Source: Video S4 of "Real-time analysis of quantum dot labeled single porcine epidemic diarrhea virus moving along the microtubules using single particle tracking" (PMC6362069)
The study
The authors label PEDV, an enveloped pig coronavirus (attenuated strain CV777), with quantum dots attached by copper-free click chemistry, and follow single particles in live Vero cells in relation to microtubules, measuring trajectory, velocity and mean square displacement.

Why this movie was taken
The authors sort tracks by place in the cell: near the cell membrane, in the middle cytoplasm, and near the microtubule organizing center. This file is the cytoplasm example. Red is the quantum dot on the virus; green is EGFP-tagged microtubules from a transiently transfected plasmid; yellow or orange is overlap. Virus was attached at 4 °C for 30 min, then cells were filmed at 37 °C by fluorescence microscopy. Single panel, small cropped view, 45 frames, 4 s apart; the printed clock runs from 0 to 176 s. A white circle is drawn on the frames, presumably around the tracked particle (the paper does not say). Other red spots are also in view. No scale bar is visible in the frames supplied.

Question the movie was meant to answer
How does a single virus particle in the cytoplasm behave relative to the microtubules over time, in path, speed and type of motion?

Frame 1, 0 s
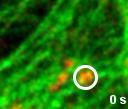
A Vero cell that has taken up PEDV is about to show how it handles a single particle along its microtubules. PEDV is too large to diffuse freely through crowded cytoplasm. In other work, coronaviruses entering by endocytosis travel inside endosomes that dynein hauls toward the microtubule organizing center and kinesin pulls outward, with pauses when motors detach, oppose each other or meet crossing filaments. The experiment asks which of these behaviours the circled particle shows: directed runs, confined jiggling or switching between them.

At clock 0 s the EGFP-labelled microtubules form a dense mesh, with bundles running obliquely through this part of the cytoplasm and few tubulin-poor gaps, so a particle almost anywhere here has a track within reach. The circled quantum-dot signal coincides with microtubule signal, which fits a virus docked on a filament, but in so crowded a network overlap alone cannot prove attachment. The signal is broad, so it may be several virions sharing one endosome, or just blur. Three other quantum-dot spots lie nearby in a line roughly parallel to the bundles, perhaps cargo on a common track. Neither vesicle membranes nor motors are labelled, and one frame carries no motion; coordinated movement along filaments will be the stronger test.

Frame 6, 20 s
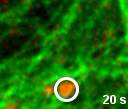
The circled PEDV cargo switches between lingering and moving, as expected if its grip on motors or microtubules is intermittent. It shifts a short way by 4 s, barely moves until 12 s, doubles back by 16 s, then takes its longest step by 20 s, bringing it beside another quantum-dot spot. That neighbour stays nearly in place during the last step, so drift of the whole cell cannot explain it.

The final displacement runs roughly parallel to the oblique microtubule bundles, and microtubule signal lies alongside the particle, which fits motor transport. The reversal could reflect a tug-of-war between dynein and kinesin, a change of filament, or recoil of a bending microtubule. One 4 s step cannot show a sustained run, and the crowded spots leave some chance that the circle has passed to a different particle.

The line of spots seen at 0 s broke up by 4 s, weakening my suggestion of a common track. The MTOC is not identifiable here, so inward and outward motion cannot be assigned.

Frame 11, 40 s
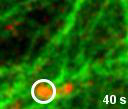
The PEDV cargo goes from a pause to a directed run. Until 32 s it only wavers back and forth beside its neighbours. It then takes two successive steps the same way, the second longer, continuing in the general direction of its long step at 20 s, roughly along the oblique microtubule band. Its overlap with microtubule signal stays strong throughout. Two aligned steps that resume an earlier heading after a stall are better evidence for motor pulling than the single step at 20 s, and probably mean that the same motor team has re-engaged a filament or won a tug-of-war. Which motor is unknown.

The small spot beside it at 20 s merges with or passes the cargo by 24 s, as quantum-dot signal appears on the opposite side. From 36 s a separate spot trails in the same direction, more slowly. The thick microtubule bundle creeps slightly the other way, so whole-cell drift cannot explain the run. The circled signal looks two-part at 36 s, so two virions or endosomes may be separating, and which particle is which remains uncertain.

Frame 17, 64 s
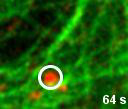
The PEDV cargo does not hold the course it took up to 40 s. It makes one more short step that way by 44 s, turns back by 48 s and nearly stalls until 52 s. It then makes two similar steps the opposite way by 60 s, obliquely toward the lower end of the thick microtubule bundle, and reverses again by 64 s. The bundle creeps slowly sideways through this whole interval, by less than a single cargo step and without reversing, so its movement cannot account for the cargo's turns. Short runs with reversals fit a cargo bearing opposing motors or switching filaments, so my suggestion at 40 s that one motor team had won holds only briefly.

From 56 s a smaller quantum-dot spot appears beside the cargo and moves the other way, while the circled signal becomes more compact. This strengthens the idea that the broad signal held two virions or endosomes that separated, though a passing particle could look the same. The neighbour's path becomes ambiguous after 52 s. Microtubule signal within the circle is mostly at one edge by 64 s, so contact with a filament is less certain.

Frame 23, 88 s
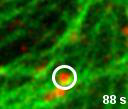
The PEDV cargo returns to a tethered, back-and-forth state, then makes a larger hop. After a short step by 68 s it slips back slowly until 76 s, goes forward by 80 s, back by 84 s, then takes the longest step of the interval by 88 s. Its two close neighbours shift the same way at 80 s but hardly follow the last step, so shared filament or cytoplasm movement may explain the former but not the latter. The thick microtubule bundle continues its slow sideways creep, covering less over the whole interval than the cargo's last step alone.

Microtubule signal persists along one side of the cargo, which fits intermittent engagement with an adjacent filament. From 72 s its quantum-dot signal is smaller, perhaps because a virion left or focus changed.

A fainter spot lingers near the bundle's lower end at 76–80 s, and a similar spot appears farther up by 84 s, advancing little afterward. If it is the same particle, it probably made a brief motor-driven run.

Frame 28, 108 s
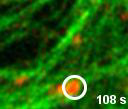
The PEDV cargo keeps shuttling instead of committing to a run. It steps sideways by 92 s, and its two close neighbours shift the same way while the microtubule mesh around them barely moves. Bulk flow is therefore unlikely, and the three may share one filament or be linked. The cargo then turns back by 96 s and takes a longer step toward the neighbours by 100 s, roughly along the oblique microtubules. By 104 s it has almost retraced that step, and it slows by 108 s. Such a quick reversal fits opposing motors or a tether better than one dominant motor.

From 92 s the circled quantum-dot signal is broader, and from 100 s it partly merges with a neighbour. Overlapping endosomes could explain this, but fusion cannot be shown. The shrinkage I noted from 72 s therefore need not mean a virion left.

A spot near the bundle's lower end lingers until 96 s. If the brighter spot farther along the adjoining microtubule band at 100 s is the same particle, it made a fast run, continued until 104 s, then stalled, probably a motor-driven burst.

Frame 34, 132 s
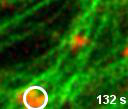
The PEDV cargo now commits to the longest unbroken run so far. It makes four successive steps the same way from 108 to 124 s, roughly along the lower microtubule band, fastest between 116 and 120 s, then slips back by 128 s and advances again by 132 s. Sustained one-way motion fits processive pulling by one motor team, probably after a tether or opposing motors let go.

The close neighbours travel with it at nearly constant spacing, so these particles may share a track, be linked endosomes, or ride a sliding or bending microtubule. The thick bundle does not follow, which argues against whole-cell drift. From 116 s a second strand shows beside that bundle and persists, so the local network is also rearranging, unless focus brought it into view.

Another quantum-dot spot apparently goes the other way: it leaves the adjoining band by 112 s, runs up along the thick bundle by 120 s, then stalls beside it. If these sightings are one particle, it outpaces the cargo, and transport runs both ways here at once, through opposite motors or oppositely oriented microtubules. It stops where a fainter spot had been sitting beside the bundle, and the combined signal is brighter than either was, so two particles probably overlap there.

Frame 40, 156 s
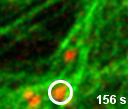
The PEDV cargo exhausts its long run, then reverses and breaks away from its companions. It barely moves until 136 s, goes a little farther in the old direction by 140 s, and pauses until 144 s. It then takes three successive steps back along the lower microtubule band toward the lower end of the thick bundle, fastest between 148 and 152 s. A sustained run out of a pause fits one motor team taking over, probably the one opposing the previous run's.

By 156 s two neighbouring quantum-dot spots remain near where the cargo had paused, so sliding filaments or flow did not carry everything together. This weakens my 132 s suggestion that the particles were linked. The signals overlap at 140–148 s, however, so the circle may have passed to another particle.

The spot stalled beside the thick bundle slips down and dims by about a third by 136 s, as if one of two overlapping particles had left or defocused. It then holds until 148 s and moves farther down between two bundle strands by 156 s, against the cargo's direction. Oppositely directed movements thus persist within this small region, and microtubule signal still touches one side of the cargo.

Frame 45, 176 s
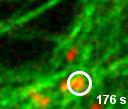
The PEDV cargo pauses again, then resumes its run in the same direction as before, now past the foot of the thick bundle. It advances slowly until 164 s, slips by 168 s mostly sideways, across the line of its run, then takes two aligned steps, the first the longest, following the lower microtubule band by 176 s. The spot between the bundle strands stays nearly still, so cell drift cannot explain the run. That spot's stall probably reflects tethering or idle motors.

From 160 s another quantum-dot spot sits beside the cargo, and it advances with it between 172 and 176 s. The breakaway I described at 156 s was therefore not complete. The spot may be following the same track or be linked to the cargo, though overlap at 168 s leaves their identities uncertain.

The thick bundle's lower part fades by 176 s, through filament rearrangement or focus. Overall, the cargo alternates wavering with bidirectional bursts, which fits intermittent motor engagement; motor identity and inward direction remain unresolved.

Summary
PEDV probably moves through this Vero cell inside endosomes that motors carry along microtubules; neither endosomes nor motors are labelled here. In other work, PEDV passes from early to late endosomes [PMC8092227]. The circled cargo lies on or beside a dense EGFP-microtubule mesh throughout and alternates wavering with short directed bursts. It makes its longest single step by 20 s, hesitates until 32 s, then continues the same way along the lower microtubule band to 44 s. It turns back by 48 s, and from 52 to 108 s it shuttles in brief steps with repeated reversals. Its longest unbroken run in distance lasts from 108 to 124 s, with close neighbours travelling alongside. It goes a little farther by 140 s, then runs the opposite way from 144 s, fast until 156 s and slowly until 164 s, leaving neighbours behind. It resumes that direction by 176 s, ending close to where it began. Meanwhile the thick bundle creeps steadily sideways until about 110 s and shows a second strand from 116 s. These changes are slower than the cargo's steps and do not follow its reversals. Intermittent motor engagement, with opposing motors or filament switching, fits this behaviour.

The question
The movie answers partly. The path is back-and-forth, with steps about twice as large along the oblique lower band as across it, as filament guidance predicts. The cargo is near opposite ends of its range at 0 and 44 s, and again at 140 and 176 s; its net displacement is under 3% of the distance travelled. Steps are largest at 16–20 s, then 116–120 and 148–152 s, but without a scale bar I cannot give velocity. Mean square displacement grows only slightly faster than time over the whole track (exponent about 1.1–1.2), but nearly as its square within the runs at 108–124 and 144–164 s (about 1.9), and hardly at all at 60–88 s. These segments are short and were picked by eye. Shuffling the order of the steps produces runs as long fairly often (about 1 in 5), so the track alone does not prove processive transport. Microtubule overlap persists, yet the mesh is too dense to prove attachment. Crowding at 20, 100, 140–148 and 168 s leaves particle identity uncertain. Motor type and direction relative to the MTOC are not shown.

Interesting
First, the cargo travels far yet ends near its start. It may be held in a balance between dynein and kinesin, or be shuttling locally before committing inward. In other work on PEDV in Vero cells, dynein inhibition or kinesin-1 knockdown left fewer moving virions, and both motors took part in bidirectional movement [PMC7872075]. I am confident of the small net displacement, less so of its cause. Filming faster than every 4 s with a labelled MTOC, with and without those inhibitions, would test whether the runs are processive and which way they go.

Second, neighbouring quantum-dot spots co-travel at 108–132 s, separate by 156 s, and one again advances with the cargo by 176 s. Virions may share or leave endosomes, or follow one track. Confidence is low to moderate because signals overlap. Labelled Rab5 or Rab7, with two virus colours, could distinguish these.

Third, another spot apparently climbs the thick bundle by 120 s, stops where a fainter spot already sat, and the brighter joint signal dims by 136 s before a spot descends by 156 s. The bundle may support two-way traffic, but the particle that descends need not be the one that climbed. Confidence is moderate for the descent, lower for the climb, whose tracking is sparse. Plus-end EB1 imaging would show whether its microtubules have mixed polarity or opposing motors act.

